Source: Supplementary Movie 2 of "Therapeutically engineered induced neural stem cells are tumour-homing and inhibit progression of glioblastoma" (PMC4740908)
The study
The authors convert mouse embryonic fibroblasts into induced neural stem cells (iNSCs) with Brn2, Sox2 and FoxG1, engineer them with reporters or a secreted anticancer protein, and test them as drug carriers for glioblastoma in culture and in mice.

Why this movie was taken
It belongs to a co-culture migration assay. iNSCs expressing a GFP-luciferase fusion were seeded 500 µm from mCherry-expressing human U87 glioblastoma cells, the separating insert was removed, and cells were filmed (20x) every 10 min for 36 h. Individual iNSCs were followed with a manual tracking plugin. The movie is a single panel showing only tracks on black: dots are taken to be tracked cells and lines their paths. Colours appear only to tell tracks apart and are reused; they are not fluorescent markers. The glioblastoma side is not marked. No clock or scale bar is printed; the matching figure covers 24 h, but the interval between the 73 movie frames is not stated.

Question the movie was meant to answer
How do individual iNSCs move when glioblastoma cells are nearby: in what direction, how far and how straight?

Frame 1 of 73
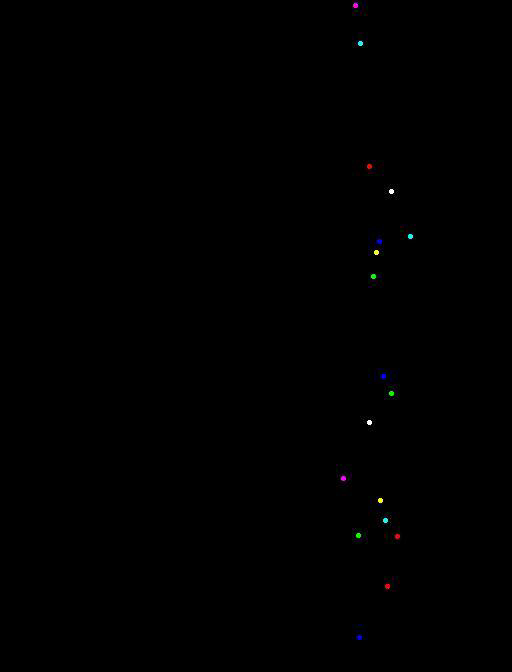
The system is a population of induced neural stem cells (iNSCs), made from fibroblasts by Brn2, Sox2 and FoxG1, facing human U87 glioblastoma cells across a cell-free gap of about 500 µm. Neural stem cells crawl by pushing out an actin-driven leading process, gripping the substrate through adhesions and pulling the cell body forward with actomyosin. In other work, glioma-derived factors such as CXCL12 (through CXCR4), HGF and VEGF bias this crawling toward tumour, which is why such cells are considered as drug carriers. The assay asks whether iNSCs behave this way: a directed cell should hold a heading, whereas a randomly moving one should turn often and gain little net distance. Removing the insert also opens free space, so cells could spread into the gap simply by escaping crowded neighbours, without sensing the tumour.

At the start, the 18 tracked iNSCs form a loose, uneven band, probably the edge the insert left, with a broad region beside it containing no tracked cells. That region probably includes the gap, but the tumour side is unmarked and untracked cells are invisible here. No cell has a path yet, so this frame gives starting positions only and says nothing about direction, speed or attraction.

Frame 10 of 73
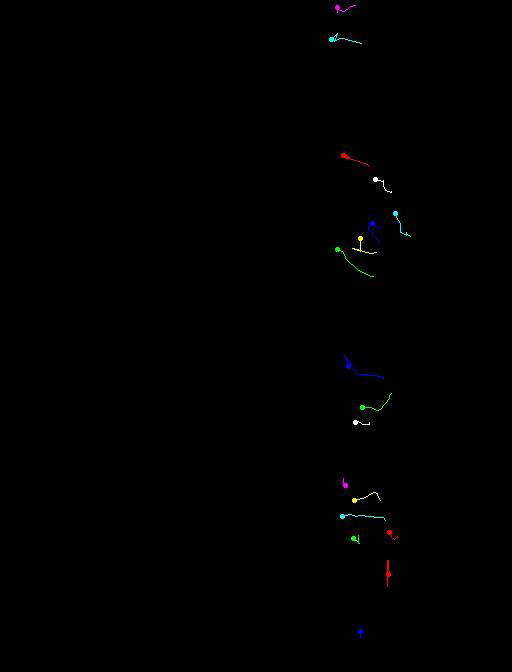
The iNSCs have polarised and begun crawling, most with a shared bias: 15 of the 18 tracked cells end nearer the region without tracks, probably the gap, while three make almost no net progress across the band. A common heading at right angles to the band suggests a cue that differs between its two sides, either tumour-secreted attractant or simply free space ahead and neighbours behind. These tracks cannot separate the two.

Individual steering is loose. A few cells hold nearly straight runs, probably with one stable leading process. Others lose their heading: one in the upper cluster advances, backs up and then turns sideways, and one near the lower end runs along the band and partly retraces its path. Such reversals fit a protrusion collapsing and another taking over, so the bias acts on a noisy, stop-and-go crawl. The foremost tracked cell hardly advances, so a position at the front does not by itself guarantee migration.

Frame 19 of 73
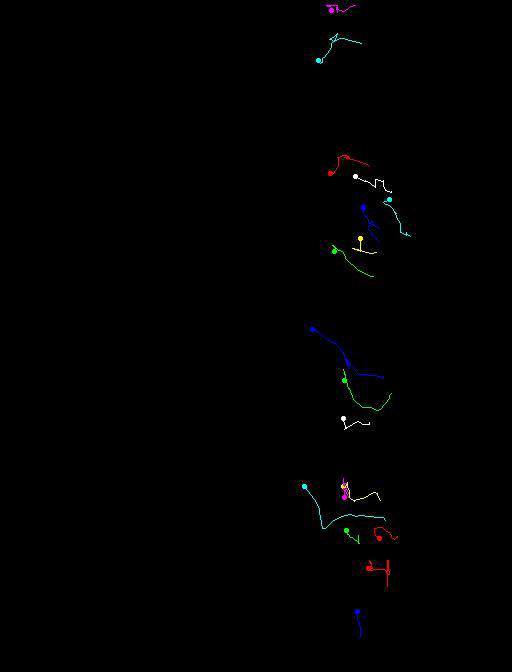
The iNSCs keep spreading toward the presumed gap, but they increasingly differ in how well they travel. Most tracked cells gain ground, while two now lead: one in the middle of the band and one lower down. Both started behind several neighbours, so sustained motility, rather than a head start, put them in front. The lower leader almost halts, then turns sharply along the band and speeds up again before angling forward, which fits one leading process collapsing and a new one taking over after a brief pause.

Other cells stall or shuttle. One in the upper cluster barely moves, and two neighbours near the lower leader repeatedly pass each other along the edge; contact between them may be repolarising them, but cell outlines are not visible. The cell that earlier retraced its path along the band now turns toward the gap, so a poor start does not mean it cannot respond. Sideways headings differ among cells, arguing against simple stage drift. Tumour attraction and free-space spreading remain unresolved.

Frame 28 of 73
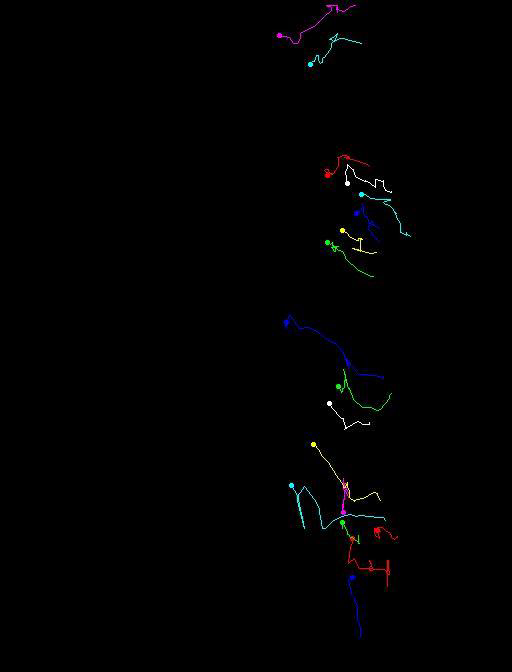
The iNSC front keeps advancing in bursts, and the cells making progress change. The uppermost cell, which had gained little ground, now makes two forward runs separated by a pause and becomes the foremost cell. The lower leader loses its lead by running back along the band, then almost exactly retracing that path before edging forward. This suggests a bipolar cell switching between opposed leading processes, perhaps along an unseen guide such as a neighbour; a tracking switch could look similar.

The two neighbours that had been shuttling together separate: one runs diagonally toward the presumed gap, quickly and then slowly, while the other moves the opposite way along the band. Contact inhibition of locomotion could explain this, but contact is not visible.

Several upper-cluster cells mostly hover. Large detours run mainly along the band, with little net retreat from the gap, so the forward bias persists despite unstable steering. Both attraction and crowding behind would produce this.

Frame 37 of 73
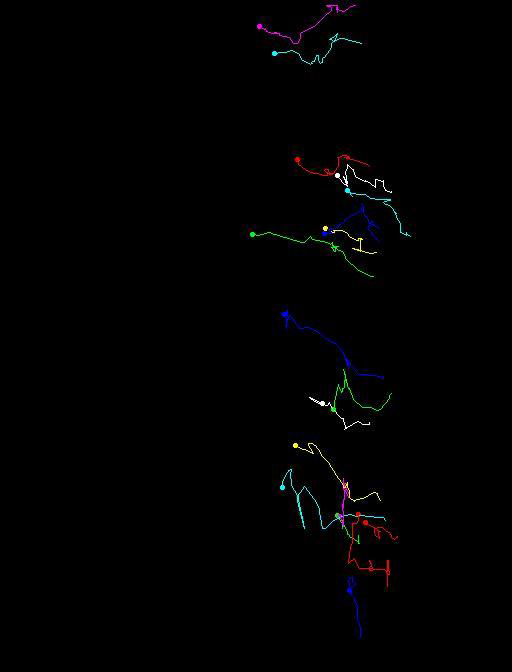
The iNSCs in the upper half of the band now supply most of the advance. Cells that had hovered in the upper cluster begin to travel, one of them making a fast, nearly straight run, pausing, then moving on to become the foremost tracked cell. Hovering was therefore a reversible pause: that cell probably stabilised one leading process after several competing ones. The two uppermost cells also keep gaining ground.

The lower half mostly loses direction. The mid-band former leader stalls, a cell below it runs forward and then backs up, and the lowest cell reverses along the band. A uniform cue alone would not explain such uneven timing, so local contacts or each cell's own polarity cycle probably matter.

Two upper-cluster cells converge and stay side by side, and two lower tracks come to overlap. This weakens contact repulsion as a general rule, although the dots cannot show actual contact. Attraction and free-space spreading remain unresolved.

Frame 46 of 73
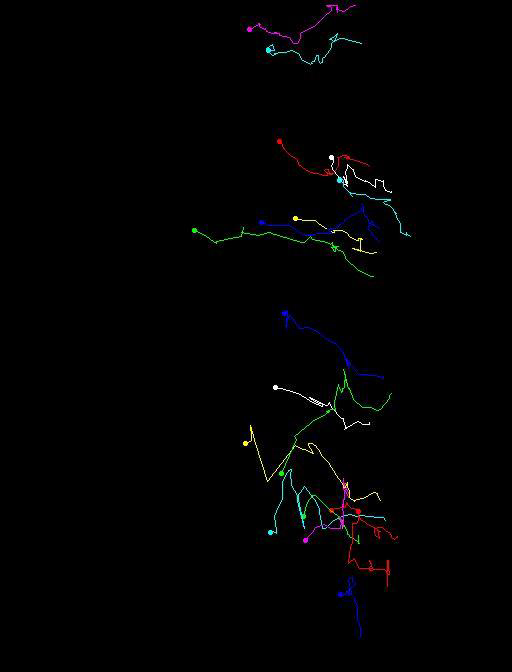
The iNSC advance becomes broader and faster: the average forward gain is about one and a half times that of the previous interval, and all 18 tracked cells now lie nearer the presumed gap than where they began. Only the former mid-band leader stays stalled. The lower half's loss of direction was therefore temporary. The cell there that had backed up runs forward again, so its polarity flipped back.

The foremost cell travels on almost straight, with one brief sideways jog, and is now well ahead of every tracked neighbour. Crowding from behind is unlikely to be driving it now, though untracked cells are invisible and intrinsic persistence could sustain its run without tumour attractant.

The side-by-side upper pair at first advances together, then separates as one cell bursts ahead and the other slows; both head forward. The overlapping lower pair also separates, with both partners gaining ground, so close neighbours need not repel each other in opposite directions.

Several lower cells veer the same way along the band, perhaps following a local guide. One lower cell makes abrupt, very fast zigzags, possibly repolarisation or a tracking error.

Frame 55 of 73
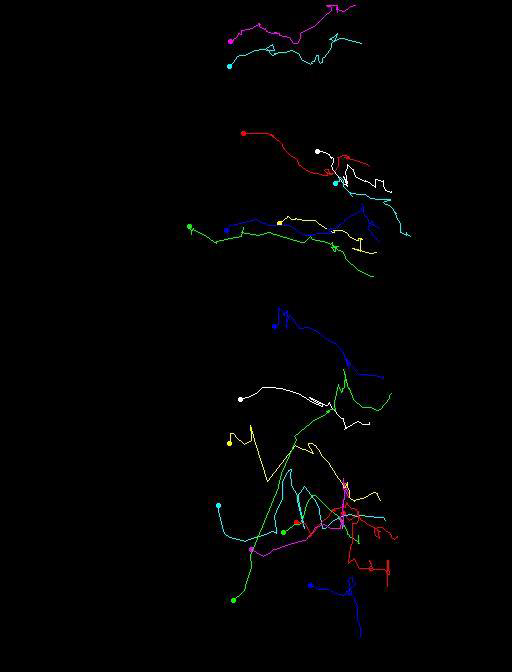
The iNSC front is evening out as cells behind the leader catch up, cutting its lead over the next cell roughly by half. All 18 tracked cells end nearer the presumed gap, some only marginally. The foremost cell nearly stops, making only a small sideways hook, while the cell trailing it and the two uppermost cells run on. The leader may be repolarising or meeting an unseen obstacle, possibly a tumour cell; its pause shows that even a very persistent run is not permanent.

In the lower half, several cells now head forward, including the lowest, which had mostly travelled along the band. Steering stays loose: one cell makes a long run mainly along the band, with an abrupt burst followed by slower crawling. The burst far exceeds its neighbours' speed, so a tracking jump is possible. A nearby cell advances, then curves the opposite way along the band, which weakens the earlier suggestion of a shared local guide. Individual polarity changes fit better, but tumour attraction and free-space spreading remain unresolved.

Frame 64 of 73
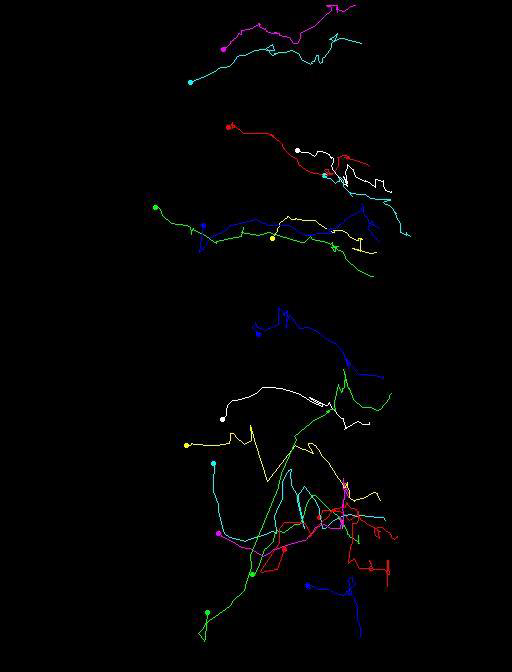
The iNSCs keep moving toward the presumed gap, and every tracked cell ends at least slightly nearer to it. The foremost cell resumes its run on the same side of the band, so nothing, tumour cell or otherwise, blocked it for good. Its earlier stop could have been a brief loss of polarity or a passing contact; the track cannot tell which. The second cell from the top also makes a long, straight run while its uppermost neighbour mostly pauses. One lower cell surges straight forward, then slows, having probably stabilised one leading process for a time.

Advanced cells still lose direction. The cell just behind the leader turns along the band and doubles back, and the long-distance lower runner hooks backward after its advance.

Two lower cells travel close together along the band, reaching that runner's earlier path, before one breaks away and reverses. Cell contact or a shared guide could couple them, though a third cell nearby heads the opposite way. Persistent forward bias with loose steering still fits either tumour attraction or free-space spreading.

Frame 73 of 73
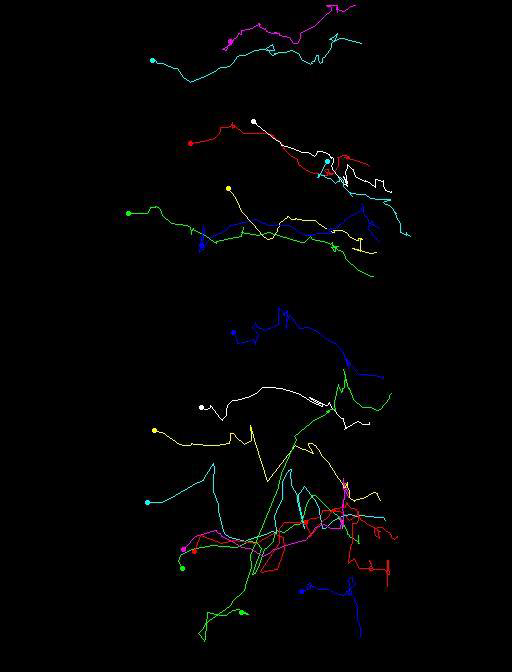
The iNSCs finish with a strong shared heading: all 18 end clearly nearer the presumed gap than they began, though the leader has gained roughly four times the ground of the slowest cell. Late switches into running continue. Two upper cells that had lagged make long, nearly straight diagonal advances, and the lower cell that was travelling along the band turns sharply forward and speeds up.

Three lower cells converge on nearly the same route, finish close together and all bend the same way along the band. This revives the idea of a local guide, such as matrix, untracked cells or contact following.

Polarity remains reversible: the long-distance lower runner heads back away from the gap, while one advanced upper cell shuttles along the band. The population is therefore directed but individually wandering. Without a tumour-free comparison here, attraction cannot be separated from free-space spreading, and absolute distances need a scale.

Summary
Induced neural stem cells migrate by probably stabilising one actin-driven leading process and pulling the cell body after it, as neural stem cells do in other work. The interval between movie frames is not stated, so times are frame numbers. At frame 1, 18 tracked iNSCs formed a loose band beside a region without tracks, probably the gap. By frame 10, 15 had moved toward it. Through frames 19–37 they advanced in bursts: some ran, others hovered, reversed or travelled along the band, and hovering cells later began running. Seventeen had net advance at frame 19 and all 18 by frame 46. The average forward rate did not fade: it was about 1.7 times higher after frame 37 than before. The lead changed early, then one cell from the upper cluster held it from about frame 36 despite a near-stop at frames 46–55. By frame 73 every cell was clearly nearer the presumed gap, the leader having gained about four times the slowest cell's ground. The population thus kept a common heading while individual polarity remained unstable, a pattern expected from a directional bias acting on noisy crawling.

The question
The movie answers this partly. Direction is clear: all 18 iNSCs end nearer the presumed gap, 15 of them on net headings within 30° of straight across it, with the bias already visible at frame 10. Distance is only relative, because there is no scale bar. Straightness is moderate and varies: net displacement is 0.38–0.72 of path length (median 0.56), highest in the leader and higher on average in the upper half than in the lower, where many cells loop, reverse or run along the band (frames 28, 55 and 73). The movie does not show that glioblastoma causes the bias. The tumour side is unmarked, no tumour-free control is shown here or labelled in the paper's other movies, and spreading into free space would look similar. Tracked cells may also have been selected.

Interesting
First, several iNSCs take nearly the same route: three lower cells converge by frame 73, and upper-cluster paths also run close together. They may follow one another, deposited matrix or untracked cells. In the paper's companion U87 movie the cells on the iNSC side advance as elongated, aligned bundles, which makes following plausible. The overlap is clear; the cause is uncertain. Imaging cell outlines and matrix, or seeding cells sparsely, would test it.

Second, some cells nearly retrace their paths, such as the lower leader between frames 21 and 24. This may reflect bipolar cells switching between opposed leading processes. Confidence is low to moderate, since the retracing steps are about ten times the typical step and a tracking error could produce them; raw GFP images with an actin or centrosome reporter would show it.

Third, the leader keeps advancing, with one long pause, while ahead of its tracked neighbours (frames 46–73), suggesting intrinsic persistence or an external attractant more than crowding. Confidence is low: untracked cells are invisible, and in the companion U87 movie many cells at the front and in the dense sheet behind it show little GFP. Comparing isolated cells facing glioblastoma, normal cells or an empty gap, with and without blocking CXCR4 or HGF (which drives neural stem cell migration toward glioma medium, PMC3618035), would separate these explanations.

